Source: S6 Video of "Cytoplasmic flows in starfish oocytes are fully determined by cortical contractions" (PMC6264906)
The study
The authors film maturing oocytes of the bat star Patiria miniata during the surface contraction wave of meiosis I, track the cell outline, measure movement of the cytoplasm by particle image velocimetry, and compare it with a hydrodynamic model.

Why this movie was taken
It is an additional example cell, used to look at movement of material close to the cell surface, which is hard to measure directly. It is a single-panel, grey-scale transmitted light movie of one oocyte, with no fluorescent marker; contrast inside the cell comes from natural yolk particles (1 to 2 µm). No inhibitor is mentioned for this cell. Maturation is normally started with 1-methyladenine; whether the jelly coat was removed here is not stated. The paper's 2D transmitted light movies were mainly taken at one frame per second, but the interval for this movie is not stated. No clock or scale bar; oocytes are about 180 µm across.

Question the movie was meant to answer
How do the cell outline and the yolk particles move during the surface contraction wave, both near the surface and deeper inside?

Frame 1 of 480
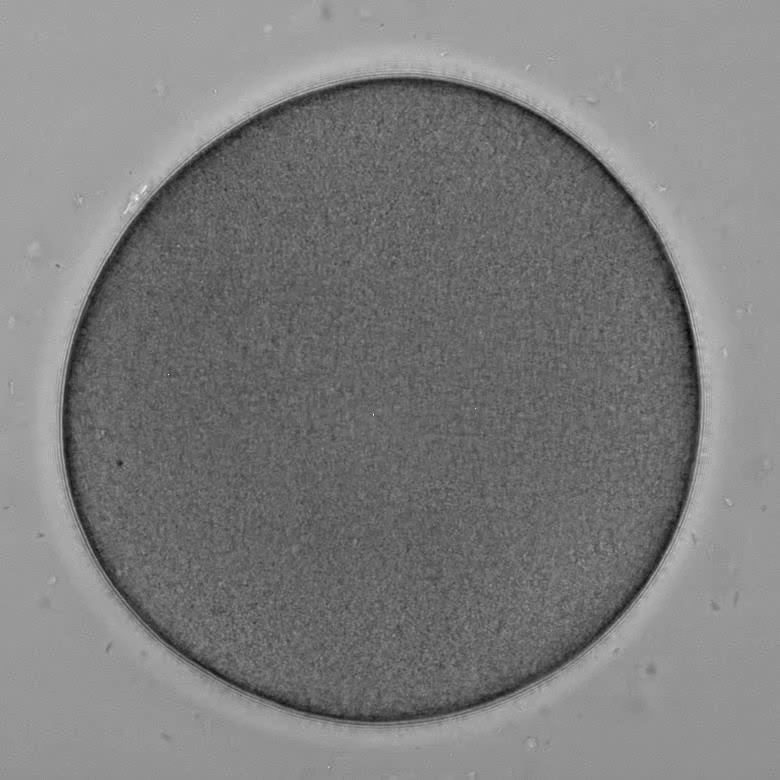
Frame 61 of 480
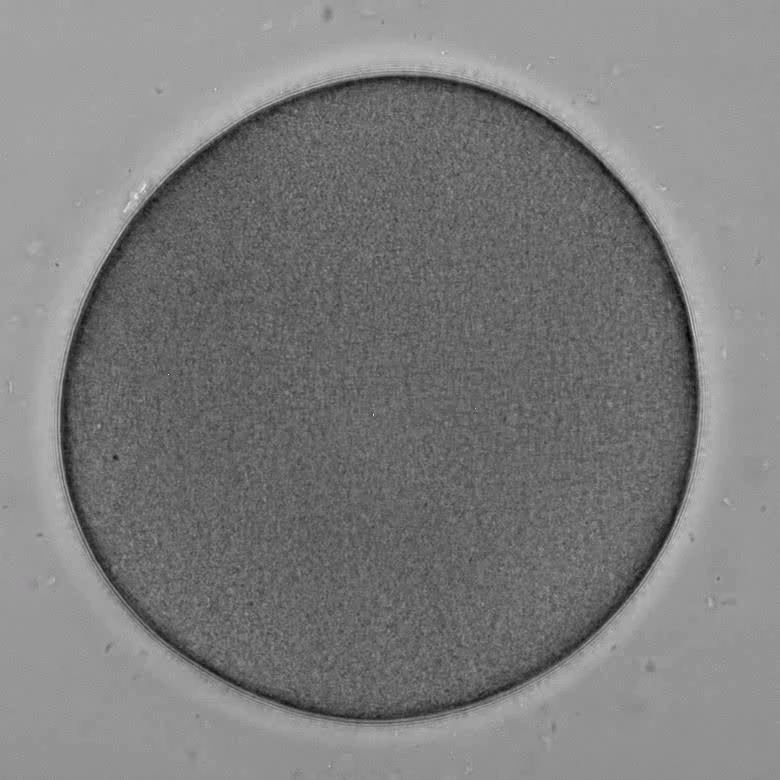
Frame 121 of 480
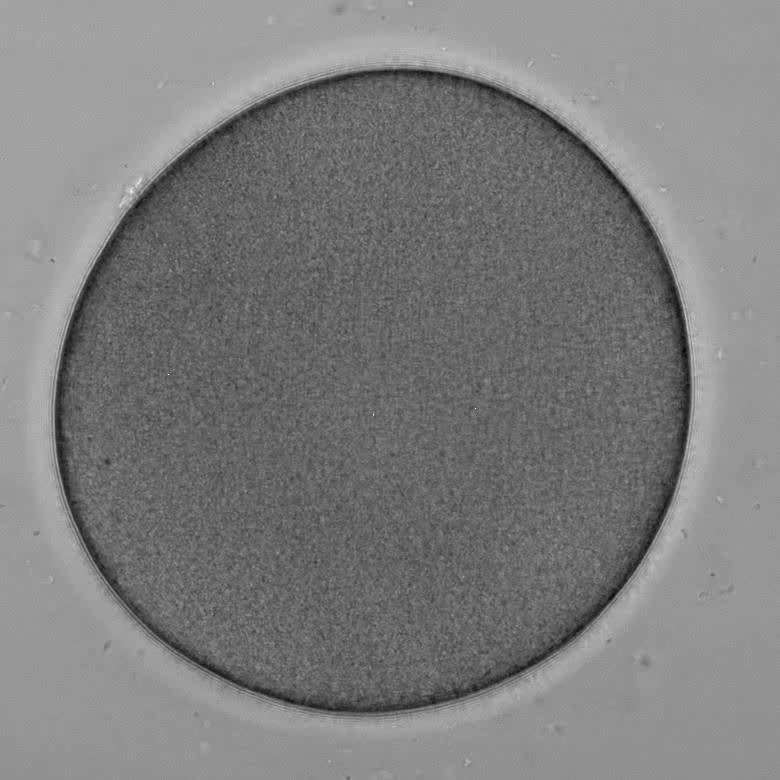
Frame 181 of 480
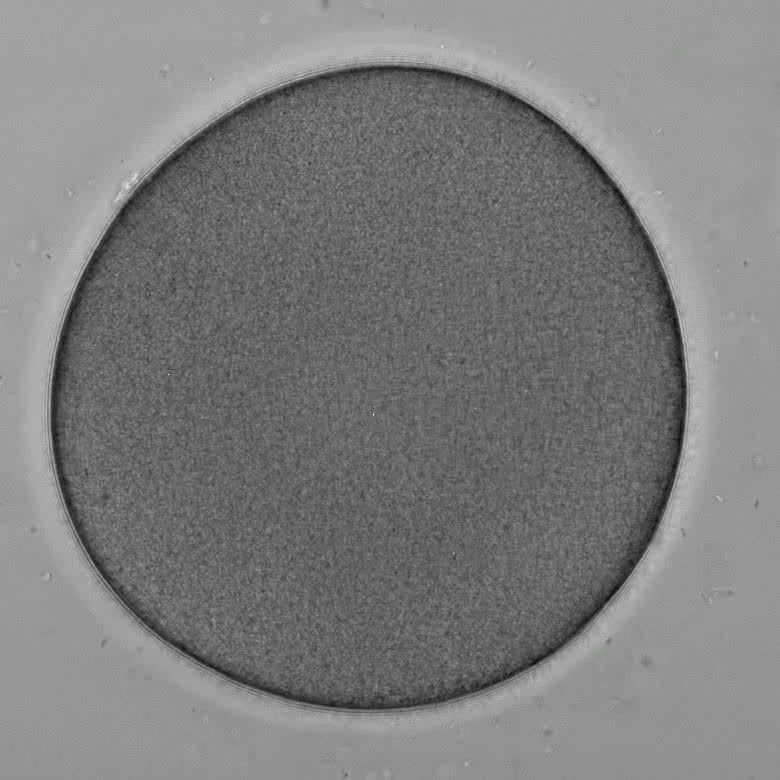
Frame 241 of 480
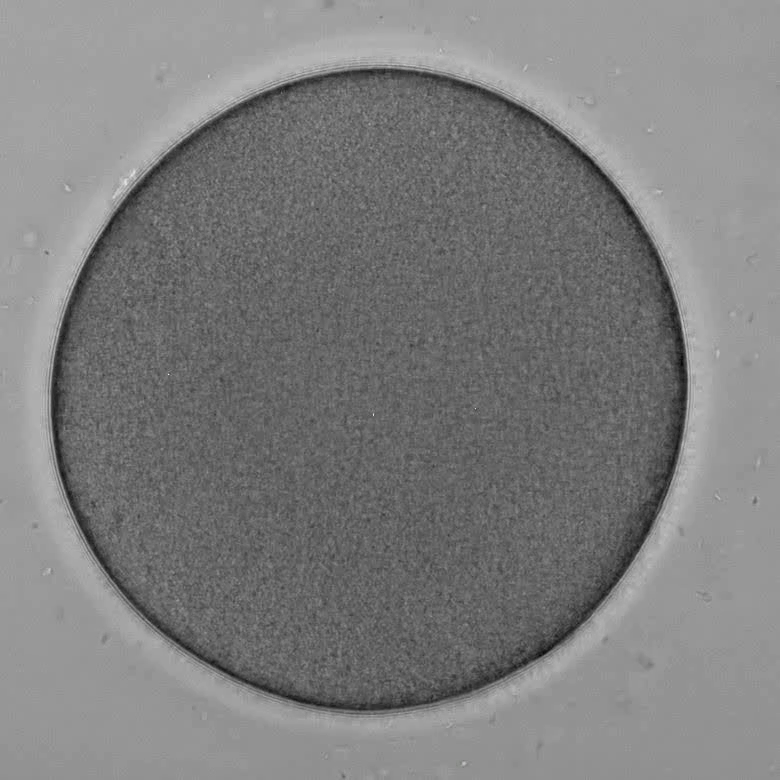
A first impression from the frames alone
A pre-wave circulation runs opposite to the wave-driven flow and reverses as the ring forms. Seen in the notes' tracking: deep yolk streams toward the later polar body site for about four minutes, fastest near frame 150, while the outline changes by only a few µm. It returns mainly on one side, dies out near frame 270, then runs the other way. The background describes movement during the wave, not an organised opposite circulation before it. Inference: animal tension below vegetal tension, or cortex sliding toward the vegetal side, could drive it without visible deformation. The lopsided return suggests that this early tension pattern is not symmetric about the later polar body axis. Rolling is unlikely as the main cause because centre and edge move in opposite directions.

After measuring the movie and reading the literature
Yolk circulates, then reverses, during egg contraction wave
Before a ring is visible in this starfish egg cell, its inner yolk streams toward the future polar-body end for about three and a half minutes and then reverses, which is most likely the already described first half of the contraction wave; in this one cell it came with little shape change and a slow turning of the contents.

What could not be tested comes first. Myosin dependence of this phase is untested, because the blebbistatin movie could not be measured. The cortex is unlabelled in S6, and there is only one optical plane.

A maturing starfish oocyte ends meiosis I with a band of cortical contraction that travels from the vegetal pole to the animal pole, where the polar body forms. The first reader noticed that, before a ring is visible, deep yolk streams toward the future polar body and later reverses, and proposed a separate, lopsided pre-wave circulation.

The movement is real. Measured relative to the cell outline, flow is near noise until about frame 40, grows to 13 um/min near frame 157, fades by frame 277 and then runs the other way at up to 16 um/min. Surrounding debris barely drifts before the wave. At its strongest the pattern is close to the simplest flow that a sliding surface can drive in a sphere, and it points within 11 degrees of the later polar body site, mostly to one side of it. A dark inclusion under the cortex slides about 20 degrees vegetally, while debris on the coat stays put.

The return is lopsided. Adding one rotation of up to 3 degrees per minute explains 92-95% of the variance at frames 145-157. Rotation inside the coat and one-sided cortical sliding cannot be told apart.

Animal-ward flow followed by reversal occurs in 3 of 3 measurable cells: this one, S3 and S12. That, and a slight flattening that begins with the flow and is larger at the vegetal pole, where the wave is known to start, make the opening half of the wave the best reading. Cortical pull as the cause is inferred; raised vegetal actin in S12 was judged by eye in one kymograph. The large rotation occurs in 1 of 3 cells.

Against this reading: for frames 97-181 this cell circulates at 8.5-13 um/min with about 0.6 um rms shape change or less, about half that of S3 at similar speed. The animal pole also flattens a little, and the vegetal pole partly re-rounds before the ring appears. A distinct early step is therefore not excluded.

The source paper states and plots vegetal-to-animal flow then reversal, supplies PIV of this very cell in S7, and cites it for strong tangential flow. What I did not find in print is the low deformation and the rotation, both from one cell.

Verdict: observation confirmed. Sliding toward the vegetal side is a supported inference; a separate off-axis circulation is not supported. Next step: fit slip and rotation across the authors' 24 cells.

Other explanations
1. Separate pre-wave circulation with its own tension pattern (first reader): about 11%. For: it long precedes the visible ring; vegetal curvature is biphasic; the axis offset is mostly one-sided; only one cell shows this long phase at low deformation. Against: axis within 11 deg of the polar-body axis, and the same order of flows in 2 of 2 other cells.
2. Rotation of the contents inside the coat versus one-sided cortical slip, as cause of the lopsided return: not separable here, since both give the same rotation mode. Rotation raises R2 from 0.79 to 0.92 at frame 157, and the core turns the same way in frames 121-181, but core values are noisy elsewhere. Stationary coat debris rules out rolling of cell and coat together. The first reader was right that rolling is not the main flow.
3. Drift or thermal convection: about 2%. The cell frame was used and the bath is slow before the wave. No pause-in-light control exists.
4. Frame or focus artefact: under 2%. Frame differences jump every 60 frames (probably keyframes), but flow is smooth across them, and the authors' PIV movie also shows strong flow before the ring.

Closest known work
PMC6264906 (opened; the source): same vegetal-to-animal flow then reversal, and tangential slip proposed as a driver. Left as new: in one cell, strong flow at about half the shape change of the S3 cell, and a rotation component that the source's axisymmetric treatment does not include.
PMC5636809 (opened in passages): the wave starts as flattening at the vegetal pole and travels to the animal pole, driven by RhoA and myosin II; blebbistatin almost abolishes contraction. No yolk flow described in the passages read. It also names an earlier wave at meiotic entry, which I have no evidence for here.
PMC10866705 (abstract only): vegetal-directed cortical actomyosin flow reorganises ascidian oocyte cytoplasm after fertilisation. Similar mechanics, different organism and stage.
Hamaguchi and Hiramoto 1978, cited by the source as a pictorial description of wave flows, was not read and may already contain more.

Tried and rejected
The first threshold outline gave spikes from uneven background; a gradient edge tracker replaced it for shape. The S3 segmentation failed once and was redone from the drawn contour; S3 flow may lead its shape change slightly (free-translation B 3.1 at frame 433 with shape near its 0.2 um noise), which is too close to noise to decide whether slip generally comes first. Core windows drop out at frames 349-433 in the deep box, probably because motion exceeds the search range, so late B values rest on outer windows with R2 of 0.42-0.93 and are less certain. Blebbistatin PIV had poor texture, few windows and one apparent jump; it is not evidence of absence. The first reader's strongly off-axis pattern was replaced by a near-axial treadmill plus rotation.

